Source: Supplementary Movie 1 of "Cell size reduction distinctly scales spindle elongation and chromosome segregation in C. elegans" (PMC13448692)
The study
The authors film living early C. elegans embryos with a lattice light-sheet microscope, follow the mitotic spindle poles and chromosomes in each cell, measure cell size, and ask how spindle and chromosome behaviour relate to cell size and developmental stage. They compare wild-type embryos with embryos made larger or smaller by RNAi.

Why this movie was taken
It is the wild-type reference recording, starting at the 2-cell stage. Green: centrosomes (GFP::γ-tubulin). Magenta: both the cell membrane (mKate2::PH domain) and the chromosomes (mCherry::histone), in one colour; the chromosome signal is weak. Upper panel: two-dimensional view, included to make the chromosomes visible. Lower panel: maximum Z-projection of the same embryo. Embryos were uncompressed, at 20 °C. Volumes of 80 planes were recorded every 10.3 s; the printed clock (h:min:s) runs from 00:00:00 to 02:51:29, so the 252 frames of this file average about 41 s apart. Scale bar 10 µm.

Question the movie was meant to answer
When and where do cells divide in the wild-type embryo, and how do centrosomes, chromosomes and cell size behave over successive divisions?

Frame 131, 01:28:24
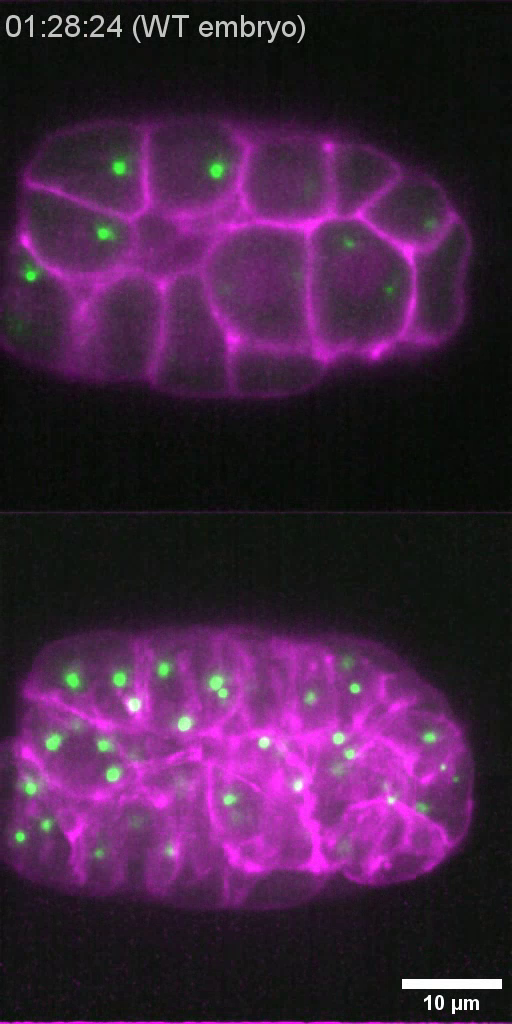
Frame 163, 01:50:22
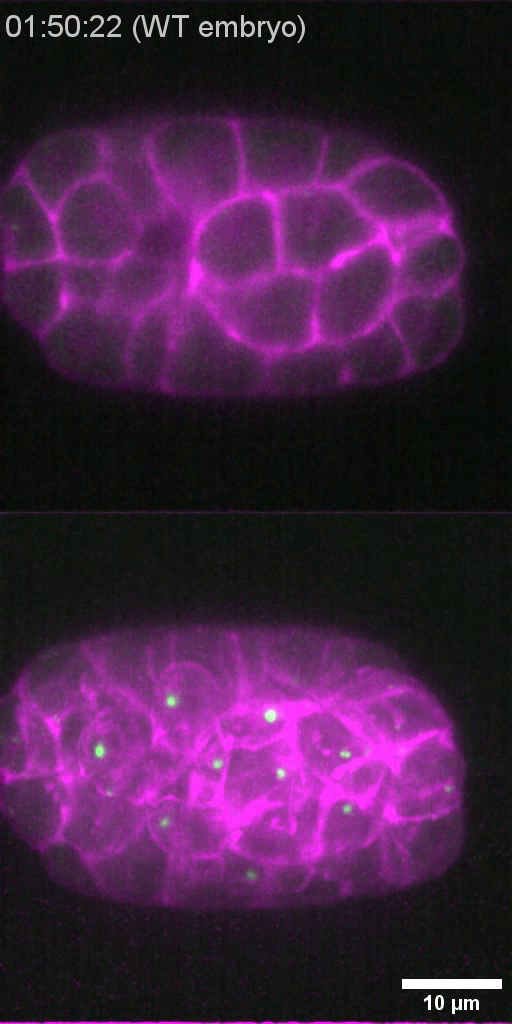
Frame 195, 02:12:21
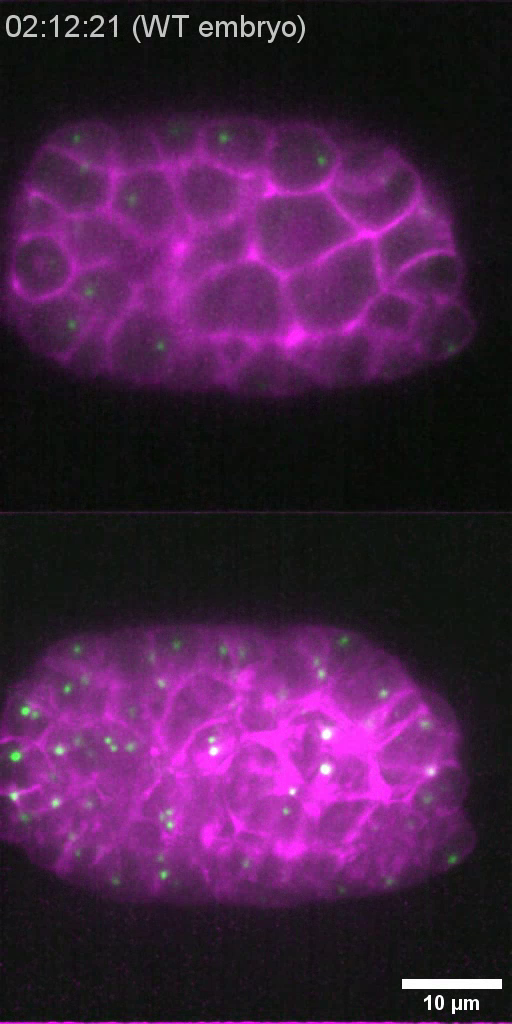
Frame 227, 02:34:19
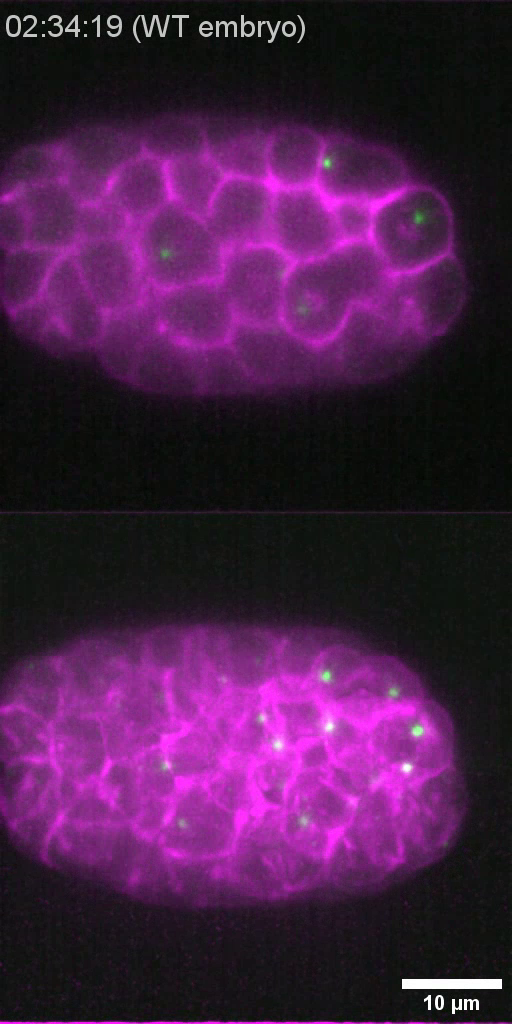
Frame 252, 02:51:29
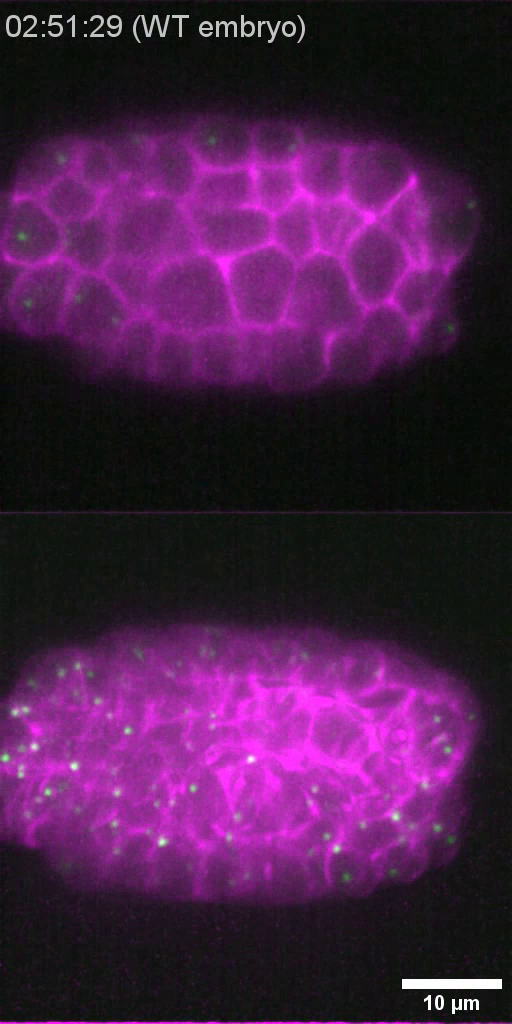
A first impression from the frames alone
E-cell centrosomes look no larger than those of much smaller cells. In frames: at 92–97 min Ea and Ep have much larger profiles than the AB cells beside them, yet their γ-tubulin foci look similar or smaller. At 147 min the poles of the large E cells are no brighter than the pole of a smaller posterior cell in the same section. Established: in early C. elegans blastomeres, mature centrosome size scales with cell volume. Inference: E cells may depart from that scaling, with centrosome size following division number or fate, while their spindles still lengthen with the cell (about 10 µm at 151 min). That would separate two scaling rules within one cell. Mitotic stage and depth are not matched here.

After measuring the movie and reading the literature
Gut-precursor centrosomes only look small before mitosis
In one normal worm embryo the large gut-precursor cells seem to have small centrosomes mainly because they enter division later than their neighbours; at their own peak, three of their four centrosomes were larger than all 29 measured in the neighbouring division wave.

What could not be tested comes first: metaphase-matched γ-tubulin volume against 3D cell volume, corrected for depth. The movies are clipped projections, so no size-volume line was fitted.

In the early worm embryo the gut precursors Ea and Ep sit inside and divide late. The first reader saw that at 92-97 min these big cells carried centrosomes no larger than those of smaller AB cells, and proposed that gut cells escape the rule linking centrosome size to cell size.

The snapshot is partly real. At frame 136 Ea and Ep have profiles of at least 99-120 µm² against about 49-65 µm² for two AB neighbours (some outlines cut). An Ep focus is only 0.6-1.1 µm across, although an Ea pole is already 1.6-1.8 µm.

The comparison crosses mitotic stages. AB cells are near their peak, whereas Ep is still maturing its poles. One Ep pole goes, unevenly, from 85 px at frame 136 to 369 px at frame 147, then falls (images). Compared at each pole's own peak, 3 of 4 E poles (2.07, 1.82-1.85, 1.81 µm) exceed 29 of 29 AB-wave poles (median 1.24, maximum 1.70 µm). These are two cells in one embryo.

Against this, the fourth pole, in Ea, stays at 1.28 µm. It is blurred and under half the area of its sister at frames 140-142; I infer depth. Some non-E poles at frames 120-126 also reach 1.87-2.03 µm.

At 147 min the E4 poles have FWHM of 0.99-1.05 µm against 0.94-1.01 µm in posterior or dorsal cells, with mostly lower areas. The posterior profile (about 70 µm²) is close to those of E4 cells (68-87 µm²), so little difference is expected.

In small ani-2 embryos 2 of 2 E poles measured rank first and second of 53, though one rests on brief peaks. In large C27D9.1 embryos Ea ranks second of 45, possibly inflated by overlap, and Ep is near the median. Overall 6 of 8 E poles are large for their movie.

The paper reports no centrosome size in the passages and figures read; it tracks poles for spindle length and notes that central cells were hard to resolve. A limiting SPD-2 pool is the established account, read through a citing paper.

Verdict: a real impression, mainly from stage mismatch with depth as a contributor. An exemption of gut cells is not supported; a subtle shortfall is not excluded.

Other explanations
1) Depth attenuation/blur of interior cells. FOR: two poles of one Ea spindle differ 2-3-fold in apparent area in the same frames (261 vs 79-125 px), the smaller blurred; the authors say central cells were difficult to resolve (Fig. S4). AGAINST as the main cause: it does not readily make an Ep pole grow about fourfold in 11 frames, though z movement may explain the uneven rise. A contributor; sole cause 0.07.
2) True lineage departure, E centrosomes undersized for cell volume. FOR: Ea2; C27D9.1 Ep near its median; E4 parity at 147 min. AGAINST: 3 of 4 wild-type and 2 of 2 ani-2 E poles are the largest or among the largest. 0.05; a modest shortfall cannot be excluded without 3D volumes.
3) Size set by division number alone. Ea/Ep have had fewer divisions than the AB cells, so this rule too predicts larger E poles and is confounded with cell size within one embryo. Poles shifting with embryo size (one embryo per condition) argue for size. 0.05 as the sole rule; not separated here by a matched test.
4) Clipping hides brightness differences. Real; makes 'no brighter' uninformative for bright poles and biases towards parity.

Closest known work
Nearest opened: PMC10898259. It states that in early C. elegans embryos centrosome size appears set by a limiting SPD-2 pool, halving each round (citing Decker 2011, Zwicker 2014), and that centrosome size scales with spindle size (citing Greenan 2010). Same: large E poles in large E cells are what that account leads one to expect. Differs: general statement and fly data, no Ea/Ep comparison. Left as new: nothing beyond an unreported, rough Ea/Ep check in one wild-type and two RNAi embryos. PMC5045193 (opened): ATX-2 and centrosome size; no E cells in the passages read. PMC13448692 (source, opened): scaling of spindle length, not centrosome size. Found not opened: PMC12632992 and PMC12687828 (preprints of the source), PMC11839165 (theory). Decker 2011 and Greenan 2010 were not returned by the searches and were not read.

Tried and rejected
The first ranking by raw area put 383-px blobs on top; these looked like overlapping poles in projection, so a roundness filter was added. A first E-versus-AB test (p = 0.0008) was wrong: it counted one Ea pole twice and omitted the dim pole; replaced by a check (p = 0.008). Fitted flux was not used for conclusions because green saturates. Watershed profiles failed for some cells (Ep at f136 split by its focus; surface cells at f145), so no size-volume regression was attempted. The top C27D9.1 track (2.80 µm, 4 frames) may be overlapping poles and was not interpreted. Cell identities are inferred from position and timing; the posterior cell at 147 min could not be named.

